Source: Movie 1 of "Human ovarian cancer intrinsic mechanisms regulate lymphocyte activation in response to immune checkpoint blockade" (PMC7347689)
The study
The authors co-culture human cancer cells with unsorted, monocyte-depleted primary lymphocytes from healthy blood donors in 96-well plates, and use this system to study lymphocyte activation and cancer cell killing with or without antibodies that block PD-1 or PD-L1.

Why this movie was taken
It is part of the first characterisation of the co-culture, following cancer cells live. GFP-transfected MDA-MB-231 human breast cancer cells (green) are cultured with primary human lymphocytes, for which no colour is stated in this movie. Movies 1 and 2 share one caption: one antibody condition is a PD-1 blocking antibody, the other its isotype control (10 µg/ml). Neither the caption nor the frames say which is shown here. Single panel, green over a greyscale image, from an IncuCyte live-cell imager. The printed clock runs from day 0, 0:00 to day 6, 16:08, with about 41 distinct images, so roughly 4 h apart (inferred). Scale bar 400 µm.

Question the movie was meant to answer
How do the number, size and arrangement of the green cancer cells change over about six days with lymphocytes and this antibody?

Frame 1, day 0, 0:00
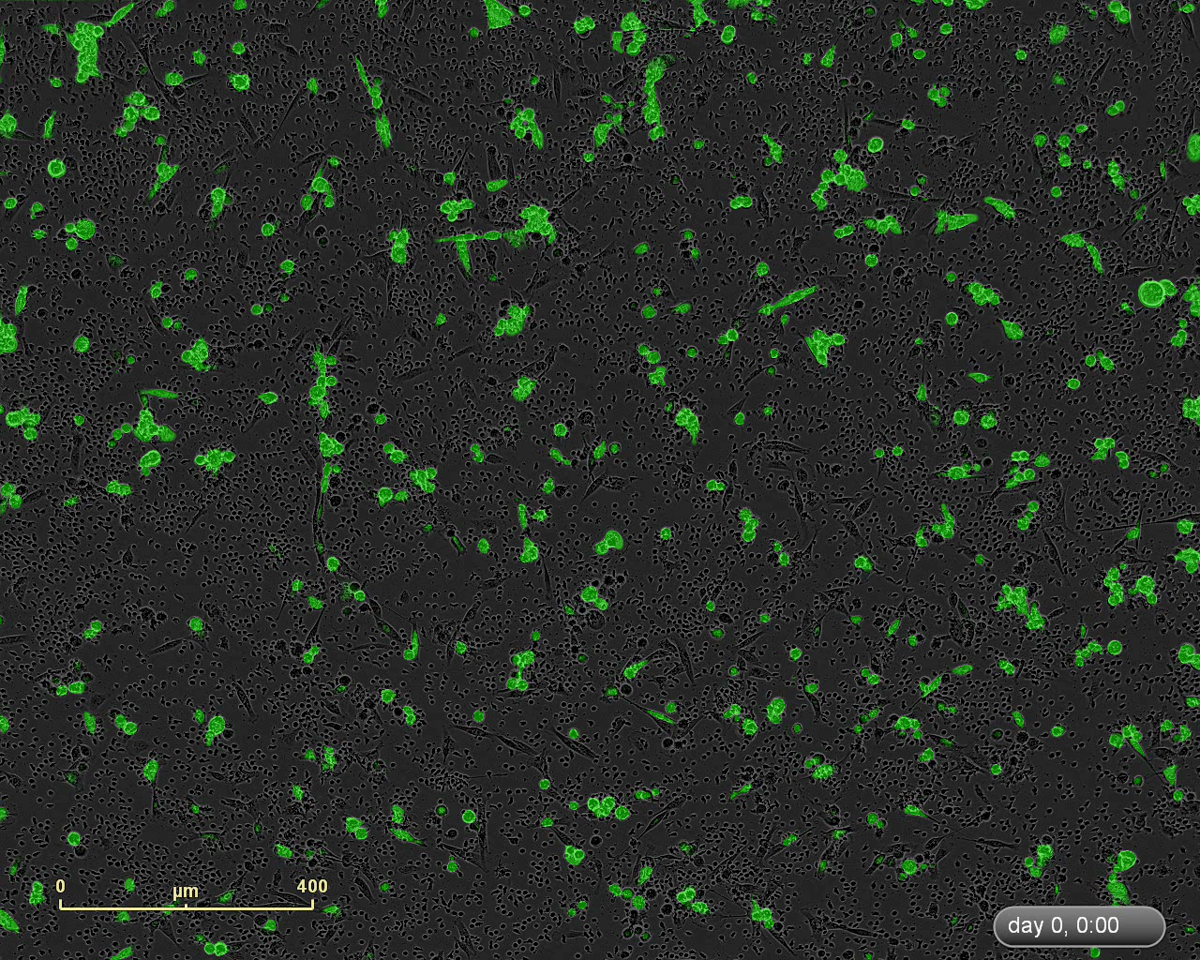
Two human populations share this well: MDA-MB-231 breast cancer cells expressing GFP, and unsorted, monocyte-depleted donor lymphocytes, which should include T, B and NK cells. The tumour and donor are unrelated, so some T cells can probably recognise the foreign HLA, while NK cells can kill without prior priming. Killing needs direct contact, through which perforin and granzymes or death ligands act. From other work, MDA-MB-231 cells carry abundant PD-L1, which restrains T cells once activation raises their PD-1. The antibody here either blocks PD-1 or is its isotype control, and the frame cannot say which. The experiment asks whether cancer cell growth or lymphocyte attack prevails over six days.

At the start, the tumour cells are numerous and scattered singly or in small groups. Some have spread into the spindle shape typical of this mesenchymal-like line, while many are still round, probably because they are newly attached, dividing or stressed; one very large round cell may be polyploid. Unlabelled spindle cells are probably tumour cells with little or no GFP, so GFP may undercount the cancer population. The lymphocytes, small outlines far outnumbering the tumour cells, lie mostly dispersed without large clusters, as expected before activation and proliferation. Some already touch tumour cells, but contact alone does not show recognition or killing.

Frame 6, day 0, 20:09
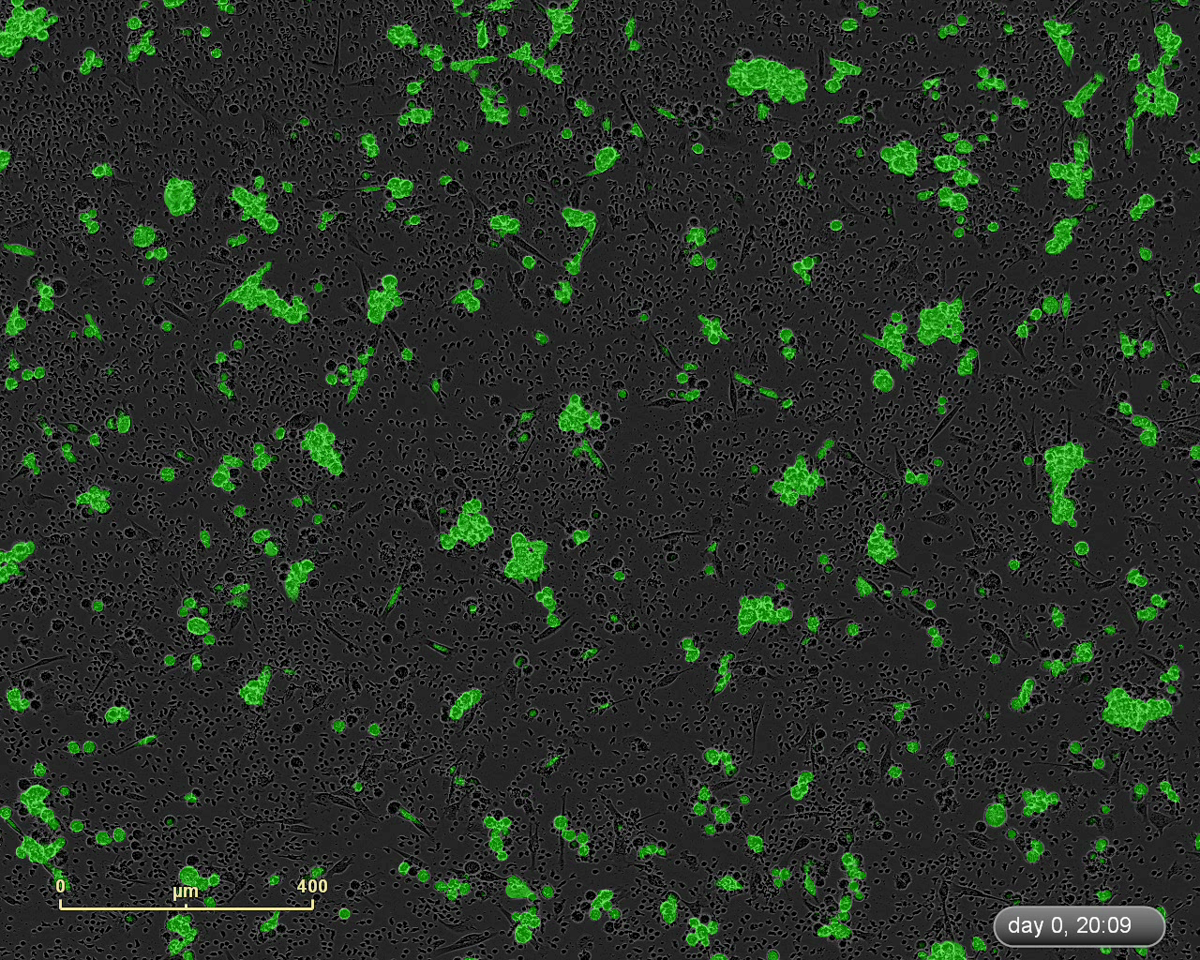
The tumour cells are gathering into compact multicellular clusters while the lymphocytes remain mostly dispersed. Small aggregates form within the first 4 to 8 h and grow gradually, so that by 20 h many GFP-positive cells sit in tight, rounded groups, often of ten or more, with fewer singles between them. MDA-MB-231 typically takes more than a day to double, so division alone could not build groups this large from single cells. Motile cells probably collide and stick, and because this line lacks E-cadherin, other adhesion molecules such as CD44 or cadherin-11 are likely candidates. Weak attachment to the plastic or lymphocyte signals could also contribute.

There is no widespread loss of GFP-positive cells, so early killing, for instance by NK cells, has not dominated, although scattered deaths could be missed at 4 h sampling. The lack of large lymphocyte clusters is compatible with T cells still being before their first divisions, which usually need a day or more of activation.

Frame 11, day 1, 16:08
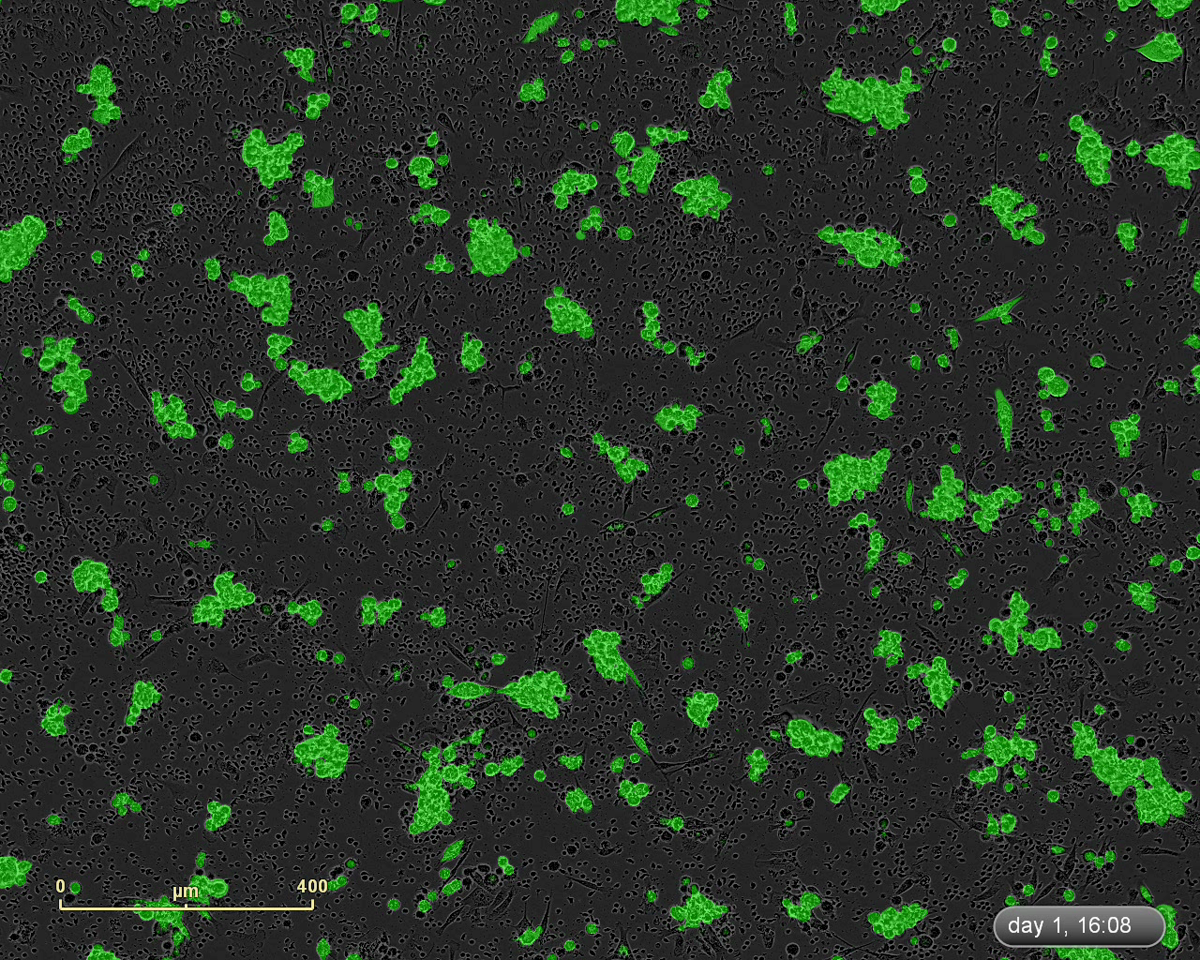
The tumour cells keep consolidating and are also gaining ground: more of the GFP-positive population now sits in compact clumps of roughly ten to several dozen cells, with fewer loose singles between them, and GFP-positive area is about 37% larger than at 20 h. The clumps do not hold their positions. The arrangement is largely different at each 4 h time point and no single shift of the field lines it up, so the clumps move relative to one another. Crawling could do this, since MDA-MB-231 cells elsewhere move at about 0.6 µm/min (PMC4049640), a path of well over 100 µm in 4 h, longer than the spacing between many groups. Drift of loosely attached clumps could add to it. A few GFP-positive cells and many unlabelled ones remain spindle-shaped, so the surface still supports spreading.

By 40 h many tumour cells could have divided once, so proliferation probably contributes to the area gain, while merging makes the clumps larger. The lymphocytes remain small and mostly dispersed, without obvious large proliferating clusters. Any T-cell response is thus still too early or too weak to stop tumour accumulation, and this cannot reveal whether PD-1 is blocked.

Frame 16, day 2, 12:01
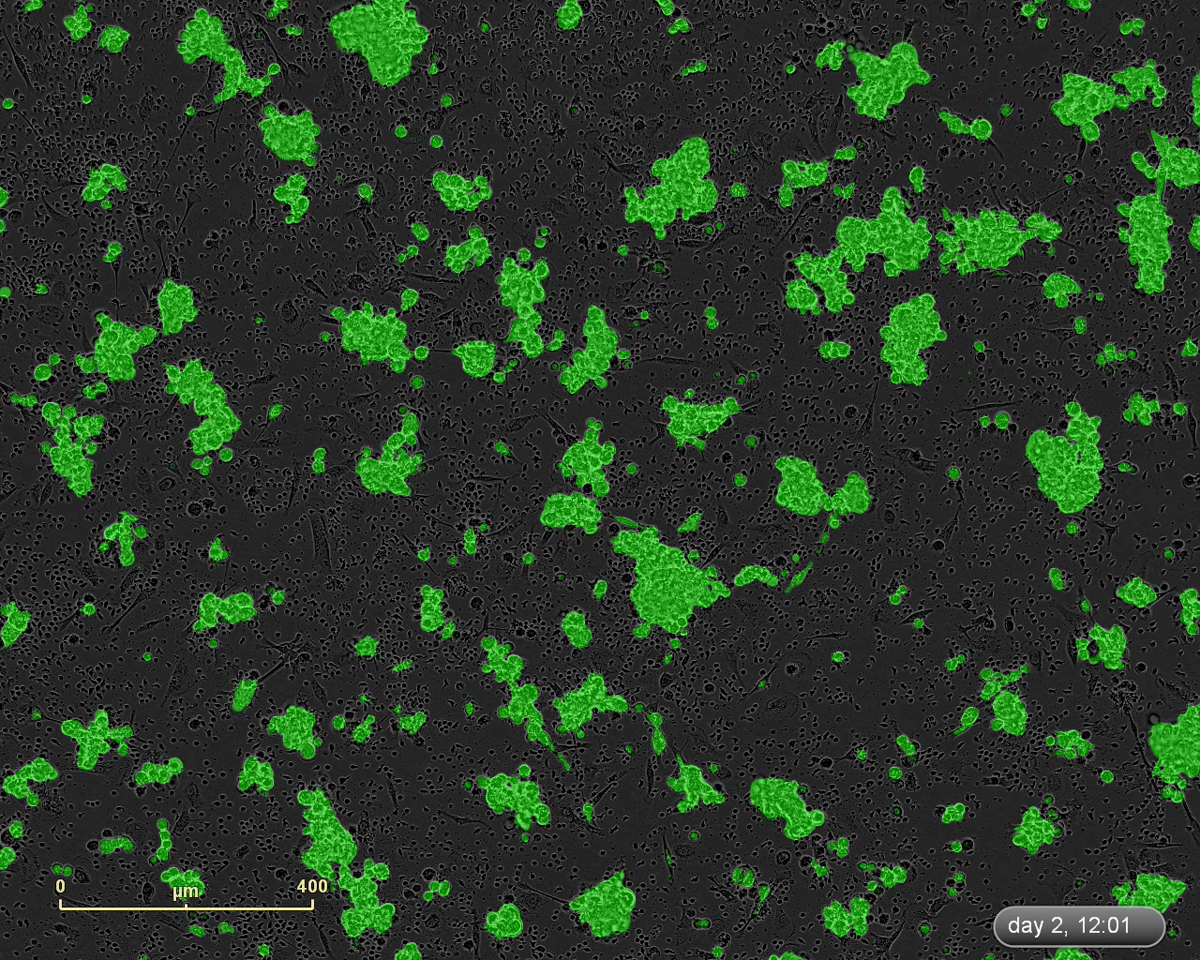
Merging now dominates tumour-cell organisation while the population still grows: the GFP-positive cells form fewer, larger masses, the biggest about 220-260 µm long and probably holding a hundred or more cells. At most one further division fits into these 20 h, so growth of single clumps cannot explain this. Several masses are lobed or joined by narrow necks, as expected when clumps meet and stick before rounding up. Small groups and spread GFP-positive cells become scarcer, yet total GFP-positive area rises by about 40% over the interval and is about 2.5 times its starting value, equivalent to one doubling in roughly 46 h. Proliferation therefore probably contributes substantially, although flattening or cells entering the field could add.

Unlabelled spindle cells remain spread on the plastic while most labelled cells clump. This weakens my earlier view that they are simply tumour cells with low GFP; some may be adherent donor cells, such as residual monocyte-derived cells.

The lymphocytes form no obvious large clusters and have thinned by about a fifth between the masses since the start, through death, departure or gathering beneath tumour. By 60 h activated T cells could be dividing, but neither expansion nor net tumour loss is visible, and clumping may shield inner cells from contact.

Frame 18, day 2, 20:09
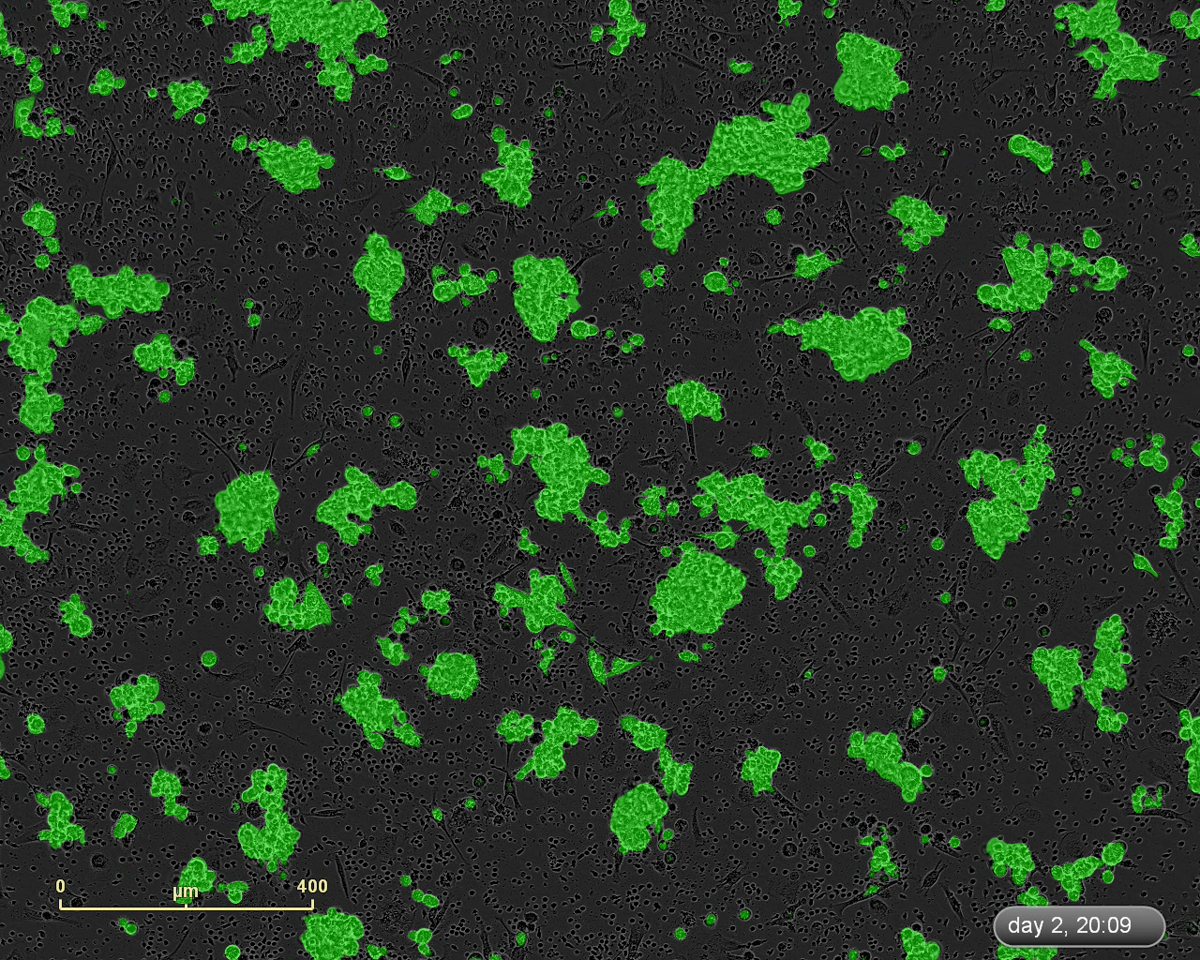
The tumour cells keep building fewer, larger aggregates, and compaction now accompanies merging. Two large masses are joined by a neck into a body about 340 µm long, larger than any aggregate at 60 h, while a mass near the field centre that trailed spread cells now has a smoother, rounder outline. If this is the same mass, cell-cell adhesion and cortical actomyosin tension are probably pulling it together. Other aggregates remain branched, so rounding lags behind joining.

Several large masses can be tentatively matched across these 8 h despite moving and changing shape, so my drift explanation probably fits small clumps better than the largest ones. Thin unlabelled processes touch some masses and could help anchor them, though their cell type is unknown.

Total GFP-positive area is about 7% higher, so tumour gain still at least balances any killing. The lymphocytes remain mostly dispersed, without the large clusters expected of vigorous T-cell expansion.

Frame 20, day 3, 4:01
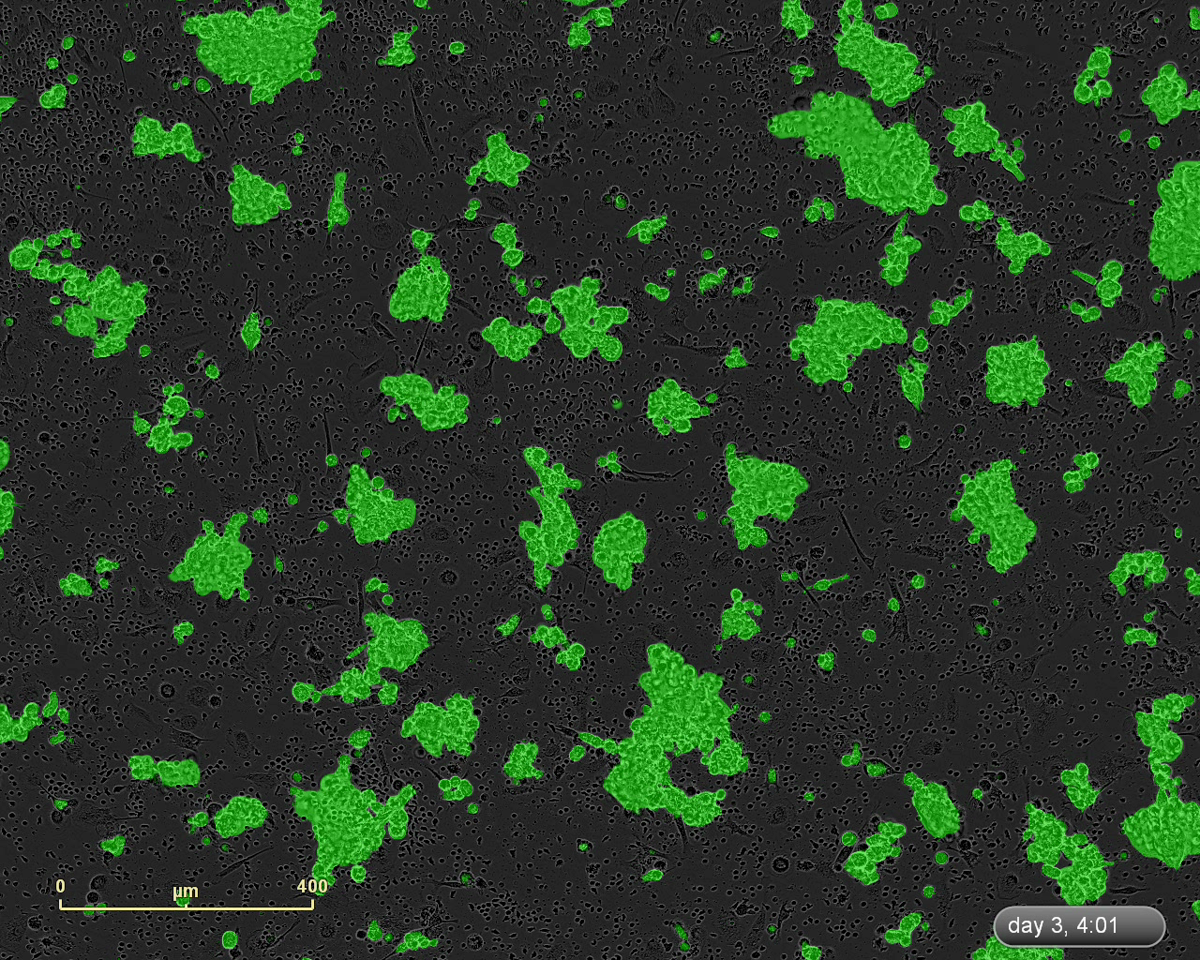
Fusion and compaction continue together, and fusion can undo rounding. The rounded mass near the field centre seems to have joined neighbours below it, forming an irregular body about 300 µm long with an open notch where the pieces have not closed up. Meanwhile the two-lobed body has lost its narrow neck and become one broad mass, and the branched mass at the field edge has acquired a smoother outline, mostly within the first 4 h. This suggests that cells rearrange after contact, probably under adhesion and actomyosin tension.

The two-lobed mass appears to shift by well over 100 µm while a tailed neighbour stays nearly in place, so a field shift alone cannot explain the movement. My suggestion that drift suits only small clumps was therefore too narrow; large masses may also be weakly held or pulled.

Total GFP-positive area is roughly unchanged, so net growth is not resolved here. Lymphocytes remain dispersed without large clusters, and no mass visibly breaks up, though killing balanced by division remains possible.

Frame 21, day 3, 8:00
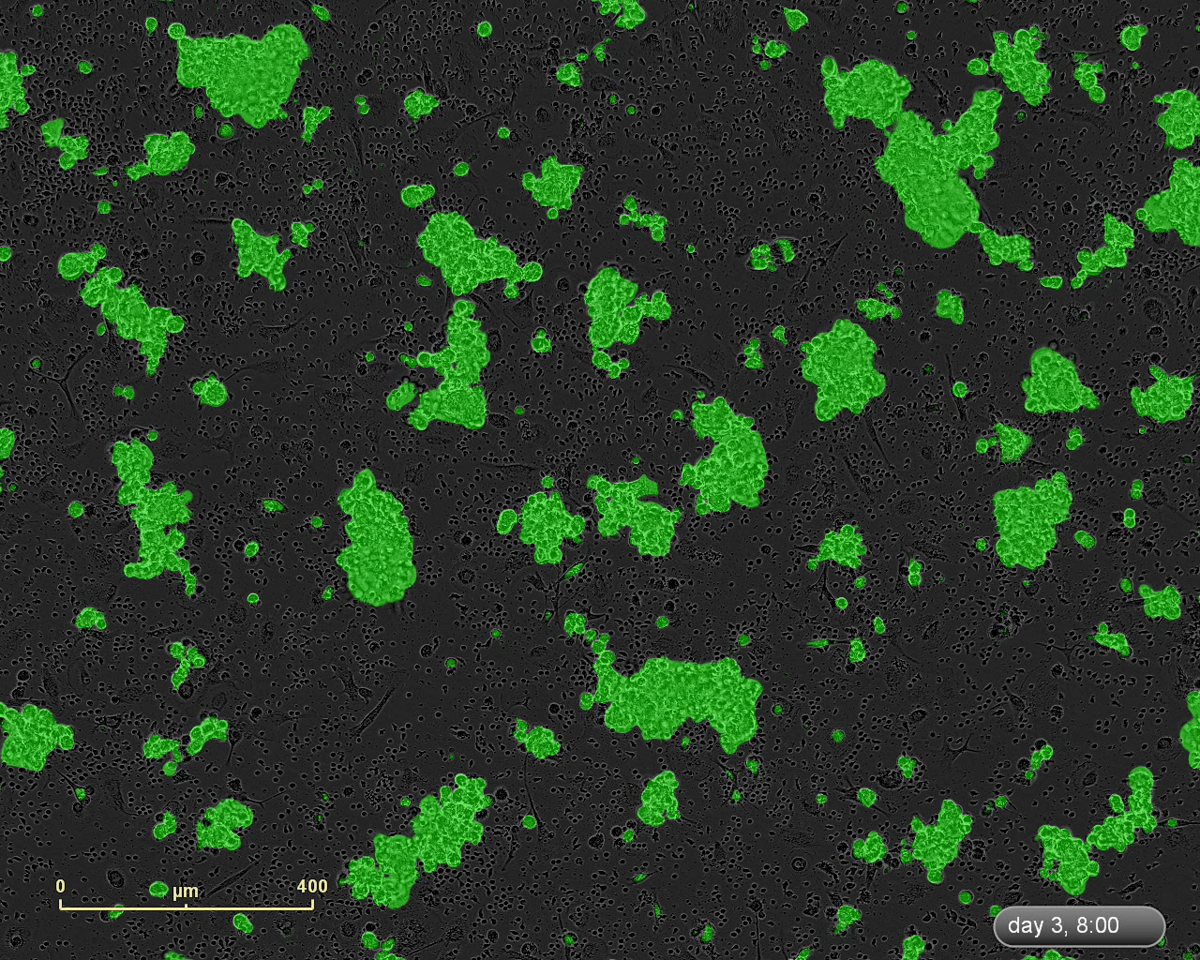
The tumour aggregates keep rearranging, and one joint now appears to close as another forms. The irregular mass with an open notch seems to have become a compact bar about 280 µm long, leaving only a shallow indentation. If it is the same mass, it has also turned or reshaped within 4 h, which fits weak substrate attachment and strong cell-cell cohesion. The former two-lobed mass now appears joined by a narrow neck to a neighbour, making a chain well over 300 µm long. Fusion therefore still outpaces rounding.

Several other masses cannot be matched confidently, including a large one in the lower left that has either moved or merged. Its absence alone is not evidence of killing.

Total GFP-positive area is similar or slightly lower, but masses crossing the field edge could account for that difference. Lymphocytes remain mostly dispersed, some bordering aggregates, with no obvious large clusters. Effective tumour clearance is still not visible.

